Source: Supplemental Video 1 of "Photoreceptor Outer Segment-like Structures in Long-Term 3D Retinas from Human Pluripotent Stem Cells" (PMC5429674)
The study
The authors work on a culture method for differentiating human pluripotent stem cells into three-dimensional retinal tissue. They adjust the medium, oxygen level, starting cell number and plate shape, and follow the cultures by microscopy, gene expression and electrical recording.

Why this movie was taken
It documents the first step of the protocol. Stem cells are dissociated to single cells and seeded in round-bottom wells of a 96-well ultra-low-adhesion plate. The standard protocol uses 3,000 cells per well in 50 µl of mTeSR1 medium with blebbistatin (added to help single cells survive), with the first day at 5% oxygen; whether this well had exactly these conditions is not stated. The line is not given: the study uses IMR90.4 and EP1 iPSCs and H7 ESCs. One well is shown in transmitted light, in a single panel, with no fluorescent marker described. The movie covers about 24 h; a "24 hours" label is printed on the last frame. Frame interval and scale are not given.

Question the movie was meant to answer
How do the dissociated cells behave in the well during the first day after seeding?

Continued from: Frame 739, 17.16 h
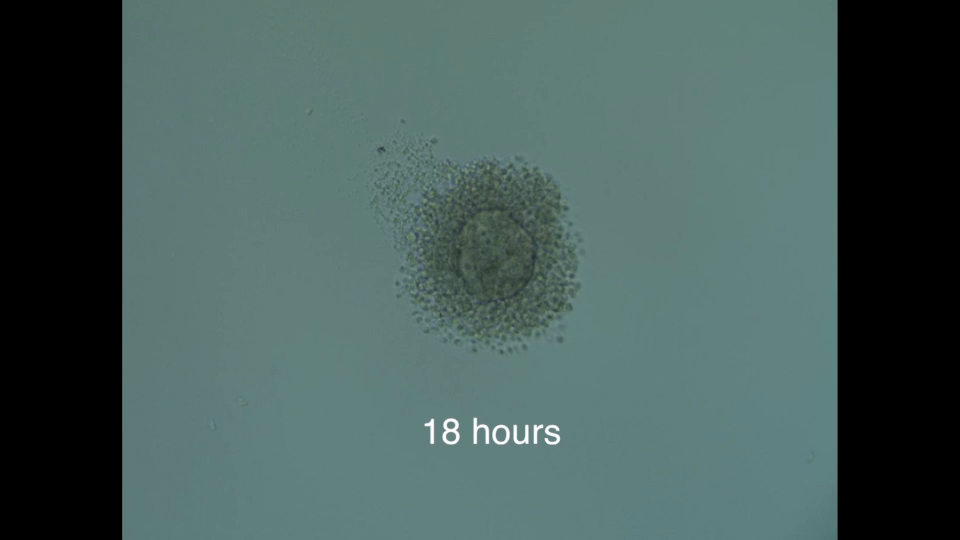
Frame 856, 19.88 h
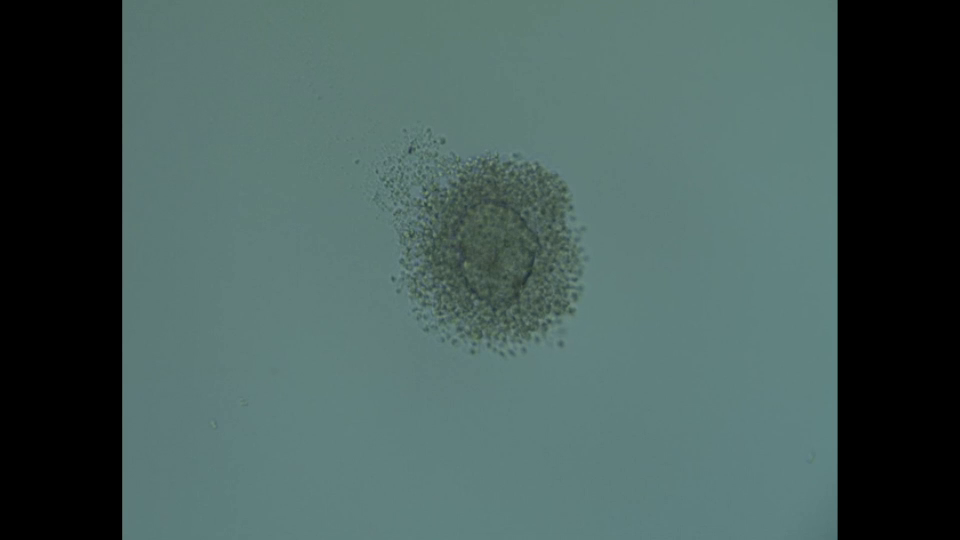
The core keeps remodelling its surface without getting smaller. Its width is nearly unchanged and its length increases slightly, while the rounded oval develops a blunt corner on the side away from the small bodies and tapers toward its lower end. The corner appears about midway and persists, so the earlier smoothing was reversible, not a steady approach to minimum surface.

Cadherin-bonded cells are probably still exchanging neighbours under locally uneven cortical tension. Shedding or local inward pulling could also flatten the flank below the corner, and slow turning of a non-spherical core would change its outline without any rearrangement. The boundary ends more broken, which gives no support for a sealed outer layer, though overlying cells could obscure it.

The coat's outer edge creeps outward by roughly half a cell diameter, mostly on the side away from the small bodies, although the core has not retracted. Its cells stay round, with no visible incorporation, so coat cells are probably loosening, spreading or increasing in number on their own. One distant body slides steadily to the flank cloud, while a dark body within the cloud shifts closer and then stalls, probably settling against its neighbours.

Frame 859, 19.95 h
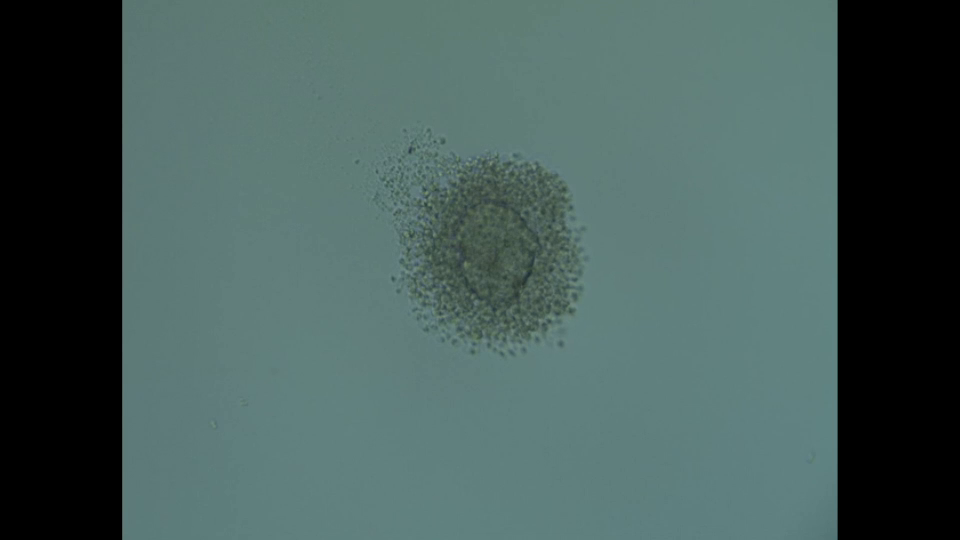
The aggregate shows no visible change in this step. The core keeps its blunt corner, its taper and the same breaks in its boundary, while the round cells at the coat's rim and the dark body in the flank cloud stay exactly where they were.

Cortical tension and neighbour exchange in the core probably act too slowly to show over one short step, since earlier reshaping took hours. However, loosely held coat cells and debris would be expected to jostle at least a little, so so complete a match may mean that the picture is repeated or that almost no time passed. The stillness therefore does not show that the corner is stable, that adhesion and tension have balanced, or that the coat cells are dead rather than simply resting.

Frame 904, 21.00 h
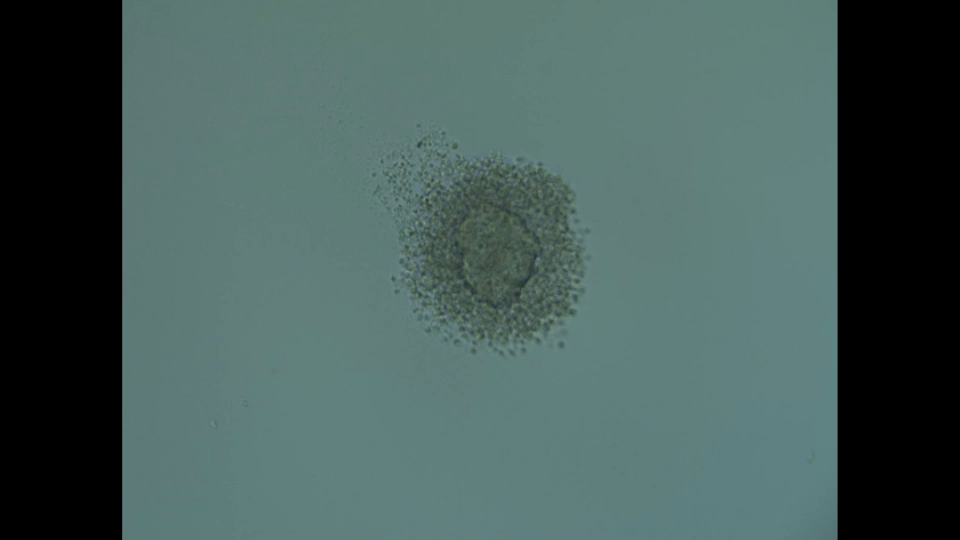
The core keeps remodelling its surface at nearly constant size. Its top edge draws down slightly and its blunt corner persists, while the lower end becomes more clearly outlined and narrows to a faceted point beside a flattened flank. Cadherin-bonded cells are probably still shifting under uneven cortical tension. The lower boundary, broken before, is now more continuous, and the interior looks more even. Surface cells sealing to their neighbours would fit, but so would a small focus change or thinning of the overlying coat, so this is not yet evidence of an epithelial layer.

The coat's outer edge hardly moves, and its round cells show no visible incorporation. In the flank cloud, a distant body slides in and joins the outer edge. The dark body and its upper neighbours shift gradually together, partly sideways along the aggregate, so its earlier stall was temporary. Such shared drift suggests loosely linked debris settling or being carried by the medium, rather than cells crawling.

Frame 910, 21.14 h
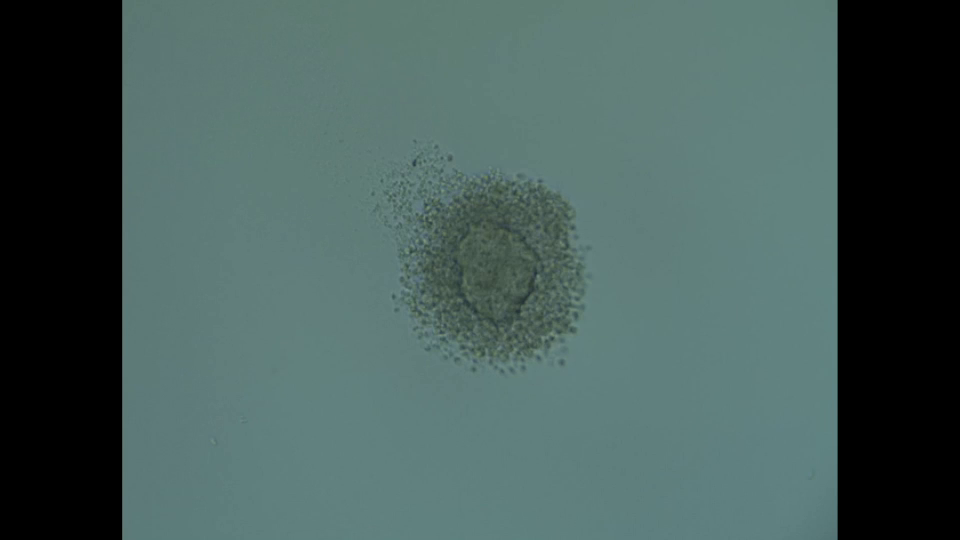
The aggregate has not migrated. The core, its coat and isolated bodies far out on the wall all move the same distance in the same direction, so the plate or view has shifted. Relative to its surroundings, the core keeps nearly the same size and tapered form. Its top edge may draw down very slightly, while the lower flank beneath the small bodies appears straighter and more continuous, so the core looks more wedge-shaped. Cadherin-bonded cells could be adjusting under uneven cortical tension, but a focus change accompanying the shift could also sharpen that boundary.

The coat's rim cells keep their positions around the core and remain round, with no visible incorporation. In contrast, the dark body and a nearby round one in the flank cloud move slightly sideways together relative to the aggregate, and the round one also moves a little away from it. Because that is not simply downhill, medium stirred by the disturbance is a likely cause, supporting the view that this material is only loosely held.

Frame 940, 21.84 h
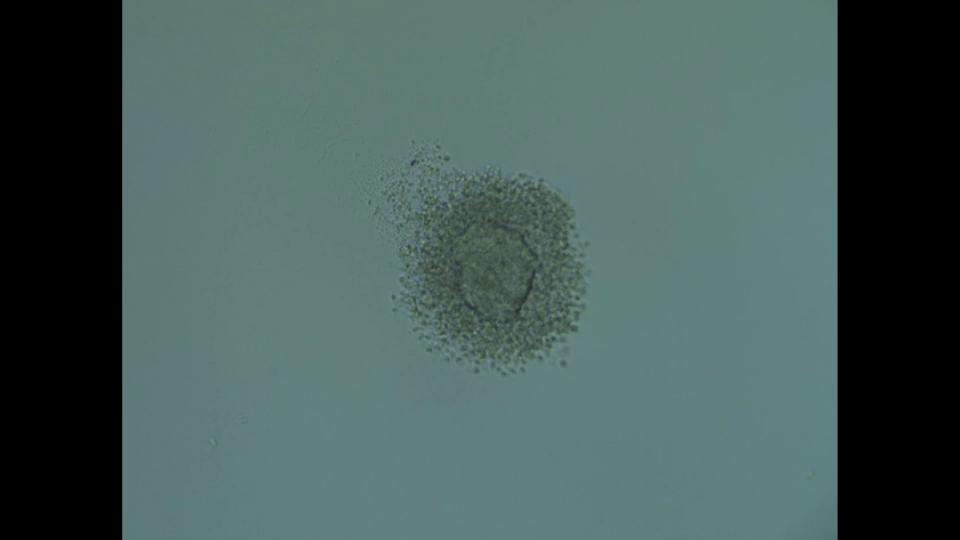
The core is losing its wedge shape and becoming a blunter, more compact mass. Its tapered lower tip draws up slightly and broadens, while the upper shoulder facing the small bodies fills out, so cells appear to be redistributed with little overall shrinkage. This fits cadherin-bonded cells exchanging neighbours under cortical tension and removing a corner that exposed extra surface. The wedge noted earlier was therefore temporary. Slow turning of an uneven core could look similar.

The surface is still not uniformly smooth: an angular notch persists at the lower flank opposite the small bodies, and the boundary strengthens there but stays faint at the shoulder. That patchiness argues against clear evidence of a sealed outer layer, although focus and overlying cells affect it.

The coat's outer edge barely moves and its cells remain round, with no visible incorporation. A small distant body slides gradually toward the flank cloud, while the dark body stays almost in place, so its earlier sideways drift has largely ceased.

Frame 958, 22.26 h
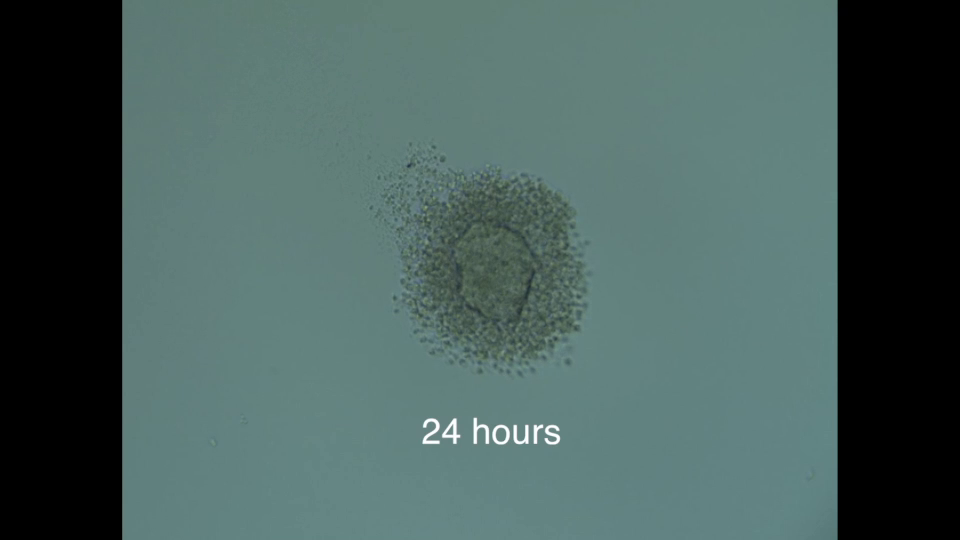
By the 24-hour milestone, the cells have formed one cohesive core that still adjusts its surface at nearly constant size. Its lower flank away from the small bodies straightens early and ends in a sharper corner, so the blunting noted before did not last. The boundary at the shoulder facing the small bodies becomes clearer, leaving a faceted outline. Cadherin-bonded cells under uneven cortical tension could produce these facets, although focus or slow turning could contribute, and a sealed epithelium is not demonstrated.

The coat's outer edge hardly moves and its round cells still show no visible incorporation. The dark body and its neighbours in the flank cloud drift slightly sideways together, as loosely held debris would.

Across the day, settling gathered the cells within reach of one another, then adhesion and tension probably compacted a subset into the core. Many cells remain outside it, viable or dying, and nothing here yet reports retinal fate.

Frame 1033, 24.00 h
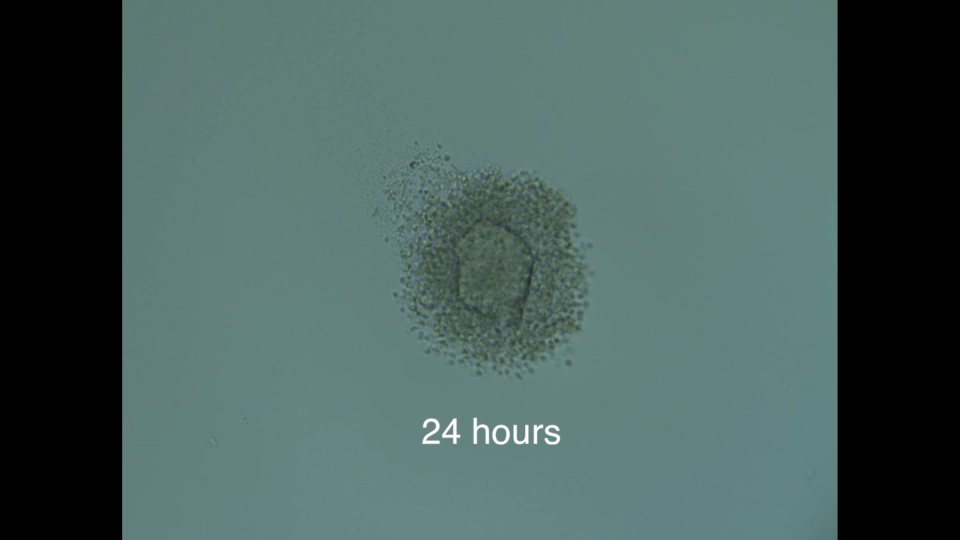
The core is still remodelling at the end of the movie, becoming slightly narrower and perhaps longer without clear loss of size. The side facing the small bodies draws in a little and its boundary becomes more continuous, while the opposite corner first rounds off and then partly returns above a long, straight lower flank. The bottom boundary becomes more broken, leaving a tapered end. Cadherin-bonded cells exchanging neighbours under uneven cortical tension could do this, though slow turning or overlying coat cells could also contribute. A closed surface epithelium therefore remains undemonstrated.

The coat's margin barely moves, and its cells stay round with no visible incorporation. The dark body and a round neighbour drift sideways together along the flank, still behaving as loose material.

These changes take a little under two hours. The day ends with a cohesive but changeable core that covers only about a sixth of the aggregate's projected area, inside a large unincorporated population whose viability would need a live/dead stain to settle.

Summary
Dissociated pluripotent stem cells on a non-adhesive surface can bind only one another. At 0 h they are single and round. Within about the first hour, gravity and the curved wall pool them into one disc, with no visible crawling. By the printed 6 h milestone, the disc has contracted to roughly half its diameter and become a rounded, darkening mass, further than pooling explains. Cadherin adhesion and cortical tension are the likely drivers, although neither is labelled.

From about 7 to 10 h the mass separates into a cohesive core and a coat of round cells, first because the core retracts, then also because the coat's outer edge moves outward. The core's shrinkage is almost over by 12 h. From 12 to 24 h its area stays level or rises by a few per cent while it lengthens and alternates between rounded and faceted. The coat keeps spreading: its outer radius grows by about a quarter between 8 and 24 h, with no visible incorporation, and small bodies remain along one flank. The movie is built from about 145 evenly spaced exposures, roughly ten minutes apart, and the printed hours first appear within about two hours of the matching labels, then stay on view, so they mark milestones rather than a running clock.

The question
The cells settle, gather and form a single compact aggregate within a day, but many remain outside its core as loose round cells. The movie answers the question clearly for this overall behaviour: the 0 h frame shows dispersed cells, the 6 h milestone shows one rounded mass, and the 12 h and 24 h milestones show a core inside a coat. It answers only partly how this happens. Transmitted light cannot show cadherin junctions, myosin activity, viability or cell identity, and blebbistatin use is unconfirmed here. With one well and no comparison, it cannot show how typical this is or which conditions matter.

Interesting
1. The coat keeps widening for hours after the core stops shrinking, so retraction cannot be its only source. Shedding, loosening, division or arrivals from the flank cloud could supply it. The coat need not be dying: in microwells, human ESC line H9 also formed a compact core inside a loose corona, both over 90% viable, and the corona came off at transfer, whereas line BG01V/hOG condensed almost completely [PMC4217711]. Weak adhesion could also place cells outside, as mouse ES cells lacking E-cadherin envelop wild-type ones [PMC3925315]. I am confident of the separation and spreading, but not of the cause. Live/dead and cleaved caspase-3 staining, plus tracking of sparsely labelled cells, would test this.

2. The core becomes paler and more even, slightly while it shrinks but mostly after about 14 h, when its area is level or rising. The background stays constant and the inner coat hardly changes, so this is not a general brightening. The core or the coat over it could be thinning or flattening, tighter contacts could reduce light scattering, or a lumen could be starting. Confidence is high for the paling and low for any cause. Confocal stacks stained for E-cadherin, ZO-1 and podocalyxin would distinguish these.

3. Corners on the core appear and disappear over hours, so it does not steadily round up like a simple liquid drop: it is roundest near 17 h, then becomes longer and more faceted. Uneven tension or slow rotation could explain this. Confidence is moderate for the shape changes, low for tension. Three-dimensional imaging with nuclear and myosin reporters, with and without blebbistatin, would separate the explanations.

